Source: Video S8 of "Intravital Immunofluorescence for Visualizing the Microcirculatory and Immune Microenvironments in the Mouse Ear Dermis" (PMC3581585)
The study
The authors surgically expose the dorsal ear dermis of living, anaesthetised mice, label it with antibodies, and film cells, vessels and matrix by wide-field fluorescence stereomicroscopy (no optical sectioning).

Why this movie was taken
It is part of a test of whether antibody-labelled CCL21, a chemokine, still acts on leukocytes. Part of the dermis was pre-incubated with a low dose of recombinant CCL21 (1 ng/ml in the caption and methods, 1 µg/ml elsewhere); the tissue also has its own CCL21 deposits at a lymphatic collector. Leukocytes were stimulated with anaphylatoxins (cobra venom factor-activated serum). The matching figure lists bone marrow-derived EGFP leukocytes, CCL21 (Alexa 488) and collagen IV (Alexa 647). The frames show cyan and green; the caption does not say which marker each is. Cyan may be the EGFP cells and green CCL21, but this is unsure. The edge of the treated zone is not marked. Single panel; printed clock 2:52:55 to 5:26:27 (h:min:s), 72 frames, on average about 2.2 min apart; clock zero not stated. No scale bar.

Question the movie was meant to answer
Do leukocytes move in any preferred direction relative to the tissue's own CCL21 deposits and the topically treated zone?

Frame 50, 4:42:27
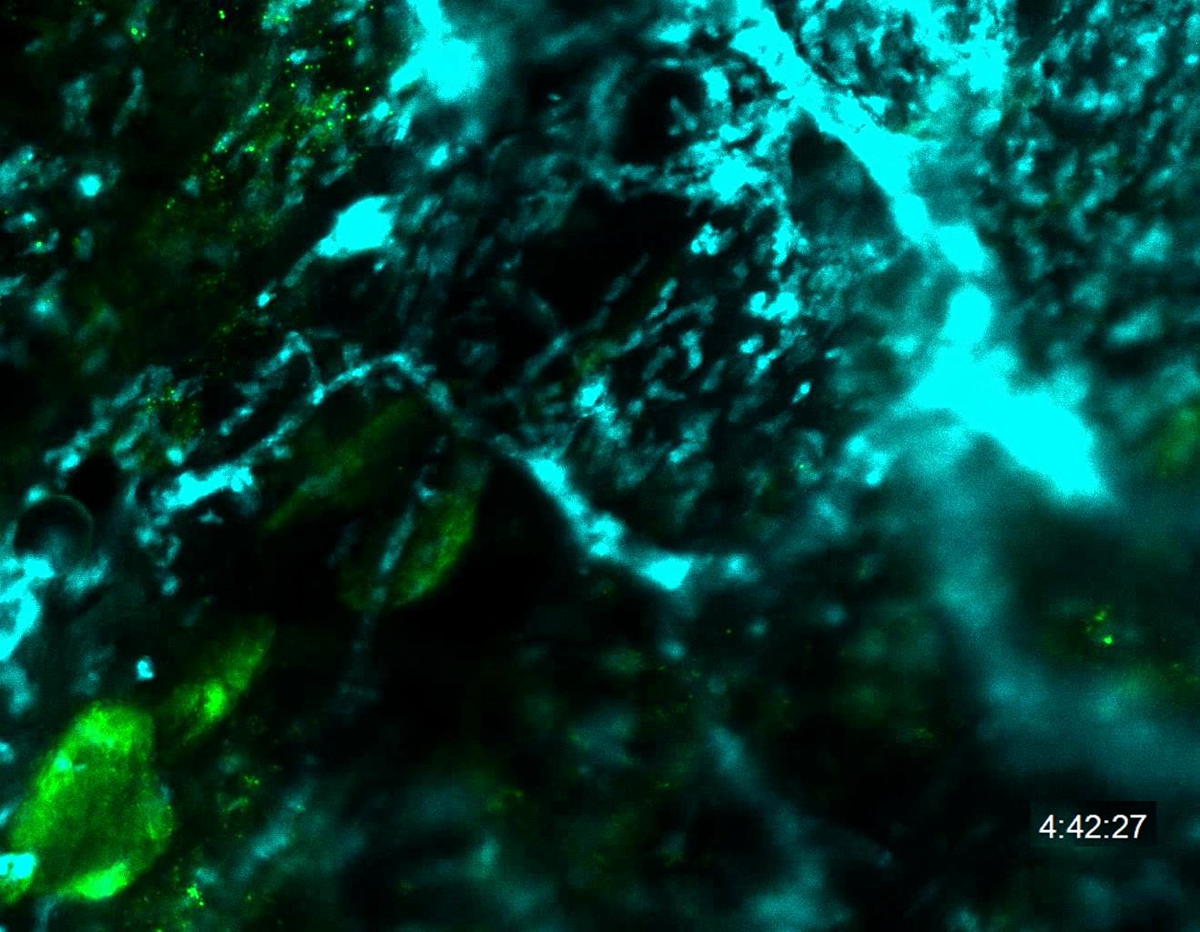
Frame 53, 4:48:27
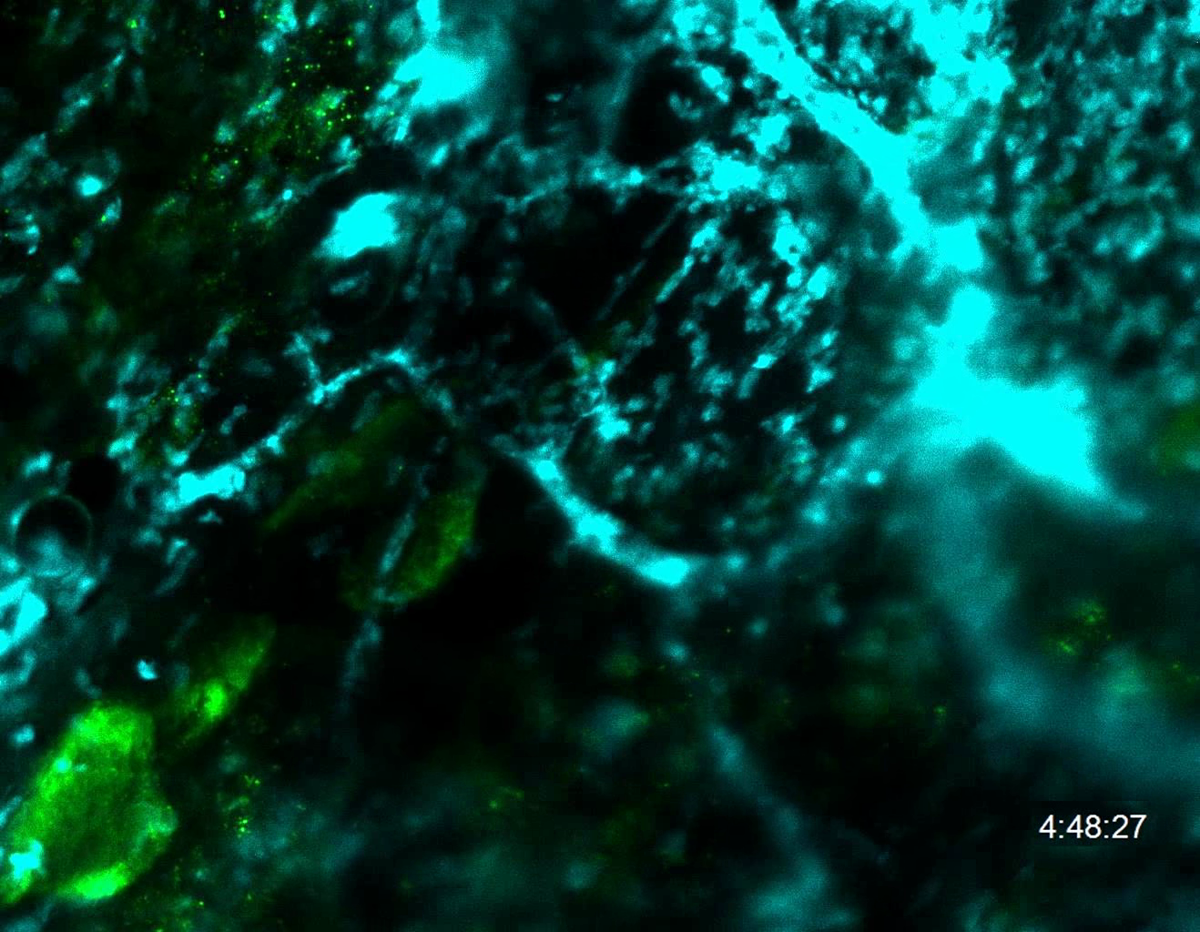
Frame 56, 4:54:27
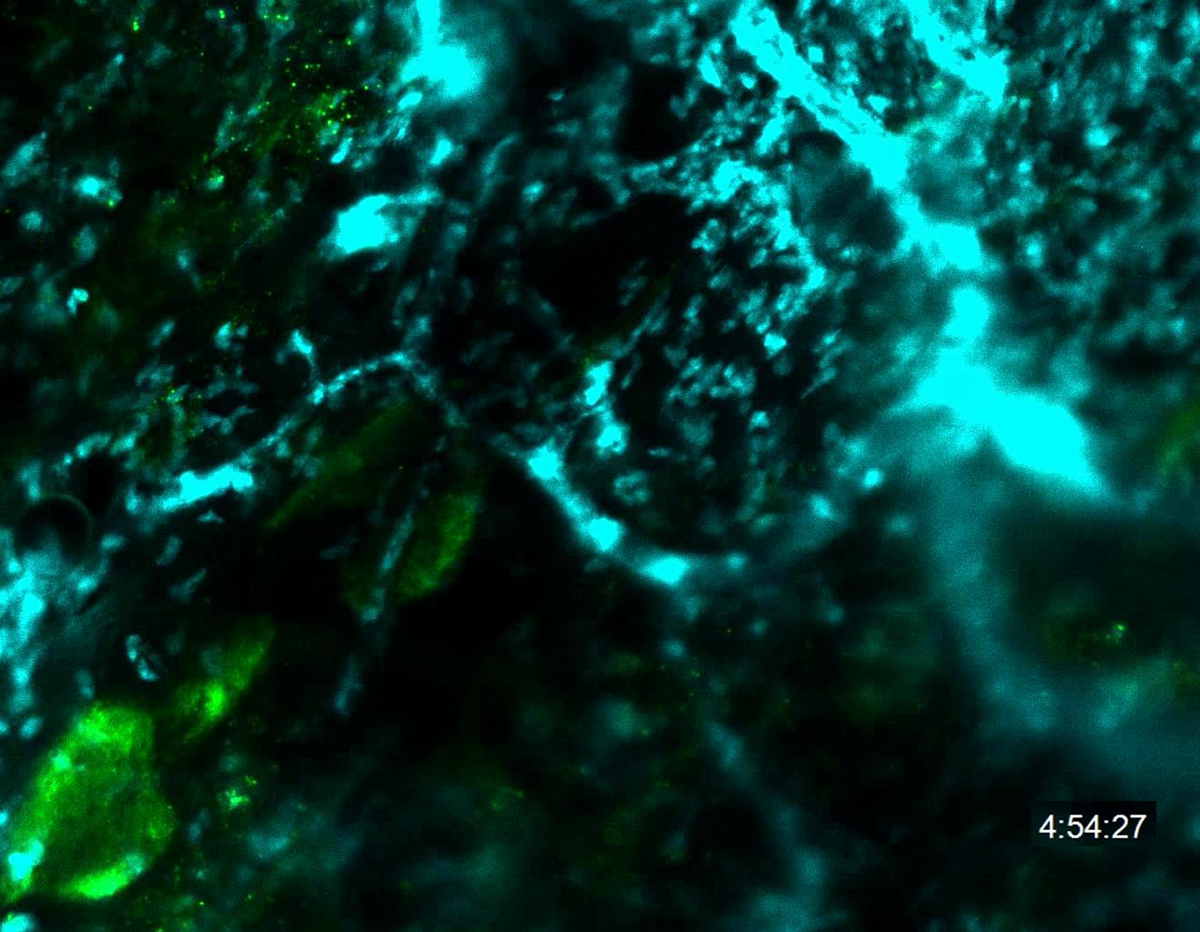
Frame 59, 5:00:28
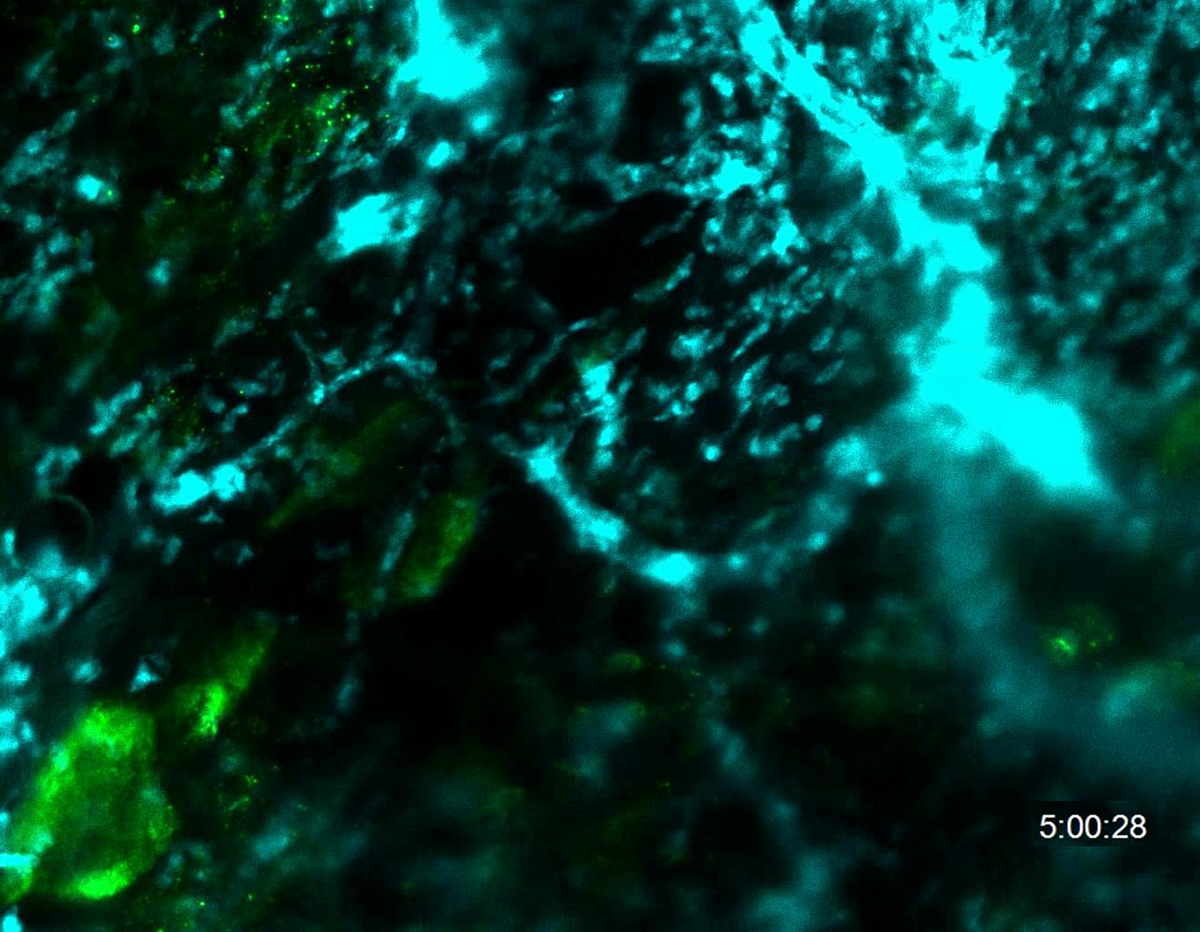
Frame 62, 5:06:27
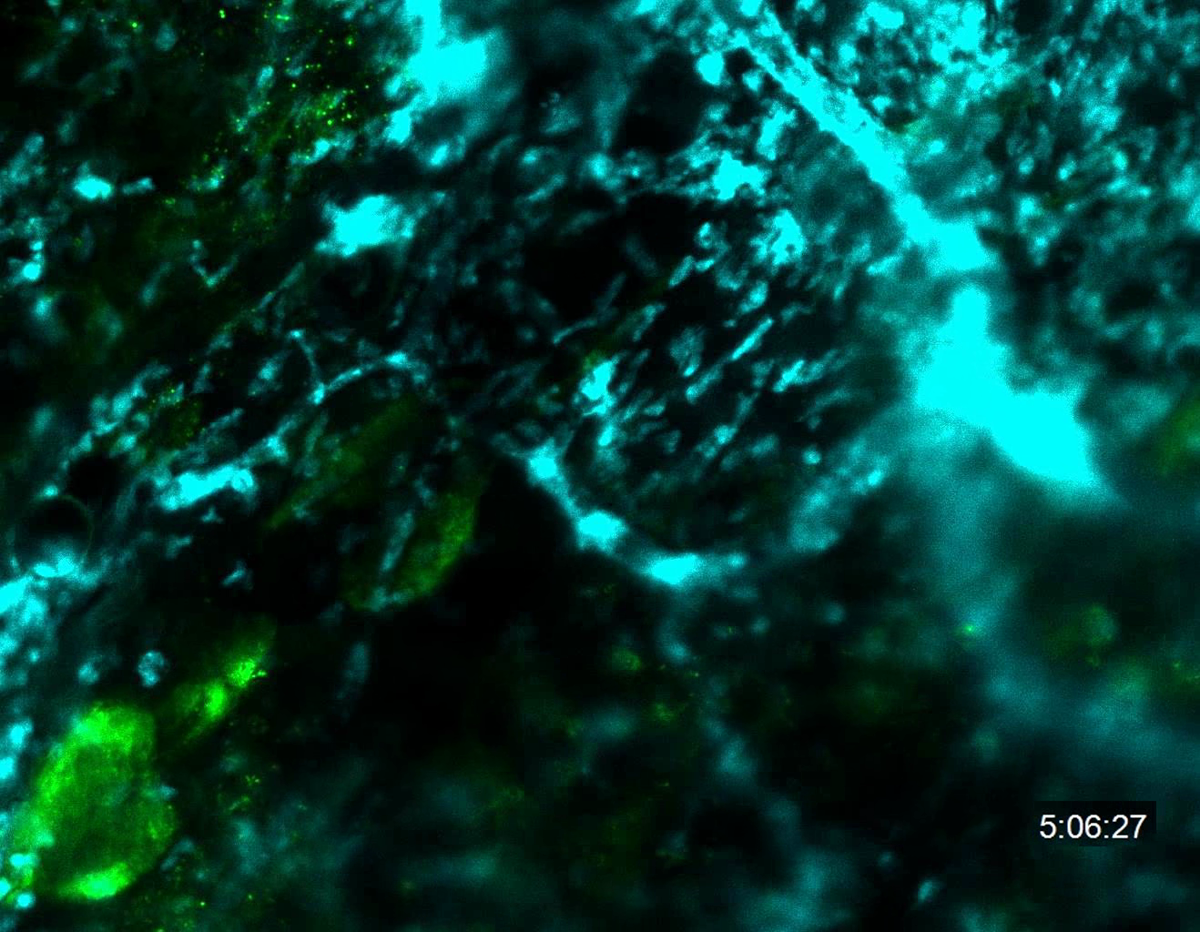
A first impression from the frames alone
Granular presumed CCL21 label travels like cell cargo and spends about 20 minutes on a fixed deposit. The frames show a granular cluster appearing below the sac at 4:40:28, reaching fixed puncta beside it by 4:48:27, overlapping the tapered deposit by 5:00:28, stepping off and back on around 5:08-5:10, and separating from the far end by 5:24:27. Meanwhile the large deposits do not shift. Back-and-forth, stepwise movement suits a crawling cell better than diffusion. Established: macrophages and neutrophils ingest antibody complexes through Fc receptors. Inference: labelling may make phagocytes redistribute the chemokine being tested, or the cell may patrol a lymphatic surface. It is not certain that one carrier made the whole journey, since it merges with fixed puncta on the way.

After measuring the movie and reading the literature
Crawling cells carry granules of CCL21-channel label
In living mouse skin, a cell-sized cluster of granules bright in the CCL21 antibody channel crawls about 190 micrometres in 46 minutes, about 22 of them on a fixed CCL21 patch, which suggests, but does not prove, that a cell had picked up some of the label.

The decisive control, the same green channel without CCL21 antibody, does not exist among these movies, and stand-in controls failed. So the movement is secure and the identity of the granules is not.

The first reader saw a granular green cluster pass a large CCL21 deposit and spend about 20 minutes on a smaller one. That is what the pixels show. Fig 5e labels this field CCL21 green and leukocytes cyan. With the static background removed, one cluster is found in 24 of 24 frames from 4:40:28 to 5:26:27. It covers 566 pixels of path in steps of 7 to 48 and reverses several times. By the figure's scale bar that is about 7 micrometres a minute for an object about 12 micrometres wide, like a crawling leukocyte. It overlaps the tapered deposit from 5:00 to 5:22, apart from one step off at 5:08. The deposits drift at most about two pixels. A dim cyan halo accompanies it in 16 of 20 measurable frames and is absent round seven static puncta, so a weakly cyan cell body is likely. The weakest join is frames 54-58, beside fixed puncta. A second object wanders at the right, less cleanly. No mobile cluster crosses the threshold in the lower field in the first 37 frames, of which the first 19 are about as sharp as the late ones; a change of focal depth could still contribute.

Uptake is not seen here. The cell arrives loaded and neither deposit dims. The granules' colour does not separate label from autofluorescence. In Video S12 one CCL21 punctum is touched by an EGFP cell, shifts, breaks up and is gone in about seven minutes. But after drift correction this is 1 of 21 contacted puncta; 20 stayed, as did all 35 uncontacted ones. My earlier count of three losses was a tracking error. The event shows that removal may happen, not that it is common. S7 could not be tested.

The source paper names phagocytosis of immune complexes as a hazard, says Fc-receptor blocking protects against it, and warns that bound antibodies may still act; it does not report carried label in the parts read. Leukocytes meeting antibody-tagged skin matrix and crawling on lymphatics are known.

Verdict: observation confirmed for one carrier. Cell cargo is the best reading. Antibody origin, engulfment, Fc receptors, redistribution of active chemokine and lymphatic patrol are untested. The caution is practical: in this movie not all CCL21-channel signal is fixed.

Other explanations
1. Unrelated granules entering and leaving focus, ~5%. For: single plane, a refocus before frame 38, dimming at frames 54-58. Against: 24 consecutive detections, steps <=48 px, neighbouring fixed puncta stay.
2. Autofluorescent leukocyte granules or green bleed from another dye, ~28%. For: no unlabelled control; signal is already granular on arrival. Colour does not decide: blue/green of the granules above their own halo is 0.15 (median), against 0.05-0.41 for static puncta in three areas and 0.05-0.13 for the deposits. Against: none in the first 19, similarly sharp frames; the authors say label exceeds skin autofluorescence.
3. CCL21 held on CCR7 or made by the cell, with antibody only reporting it, ~7%. Not separable here.
4. Loose dye or antibody aggregate taken up as debris, not pulled from deposits: perhaps half of the 60% for antibody-derived label.
5. Aggregate drifting in fluid or lymph, <3%: it reverses, stops and changes shape.
6. Patrol of a lymphatic surface as a distinct behaviour: cannot tell from one carrier, 22 min and no depth.

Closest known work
Nearest opened: PMC3581585 (source paper). Same data; it predicts immune-complex phagocytosis as a hazard and says the block prevents it. Left as new: an actual label-bearing crawling cell in its own movie and one punctum lost after contact.
PMC9606225 (opened at passages): intravital imaging of dye-labelled anti-collagen VII IgG with EGFP neutrophils in mouse ear skin; FcgammaRIV block protects. Same: leukocytes meet antibody-tagged skin matrix. Differs: disease model, target, imaging on days 1, 3 and 8; no carried granules in the passages read.
PMC5347029 (opened at passages): neutrophils crawl on lymphatic endothelium at 4-6 um/min, CCL21/CCR7-linked. Same: comparable speed and surface. Differs: cremaster muscle; no carried label in passages read.
Listing only, not opened: PMC8149704 (antibody-bound amyloid removed by phagocytes: same principle, other deposit); PMC6321256 (fluorescent CCL21 to follow CCR7/ACKR4); PMC12839967 (CCL21 gradients remodelled by proteolysis).

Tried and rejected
S12 punctum survival: a first, drift-uncorrected count gave 3 of 4 long-contact puncta lost. After drift correction it is 1 of 3 long-contact and 1 of 21 contacted overall (one more, at (453,445), dims to 0.34-0.43 of its start and is just outside the criterion); the earlier count is withdrawn. Halo test: first count included a frame with no pixels; the recount is 16 of 20. Colour match between granules and static label: does not discriminate. Deposit depletion in S8: none. S7 search for mobile granules: dominated by cyan cells over fixed green. Control for mobile granules with other labels: S11 red and S5 green (checks gave no output, 42 swamped by red cells) are uninformative, not negative.

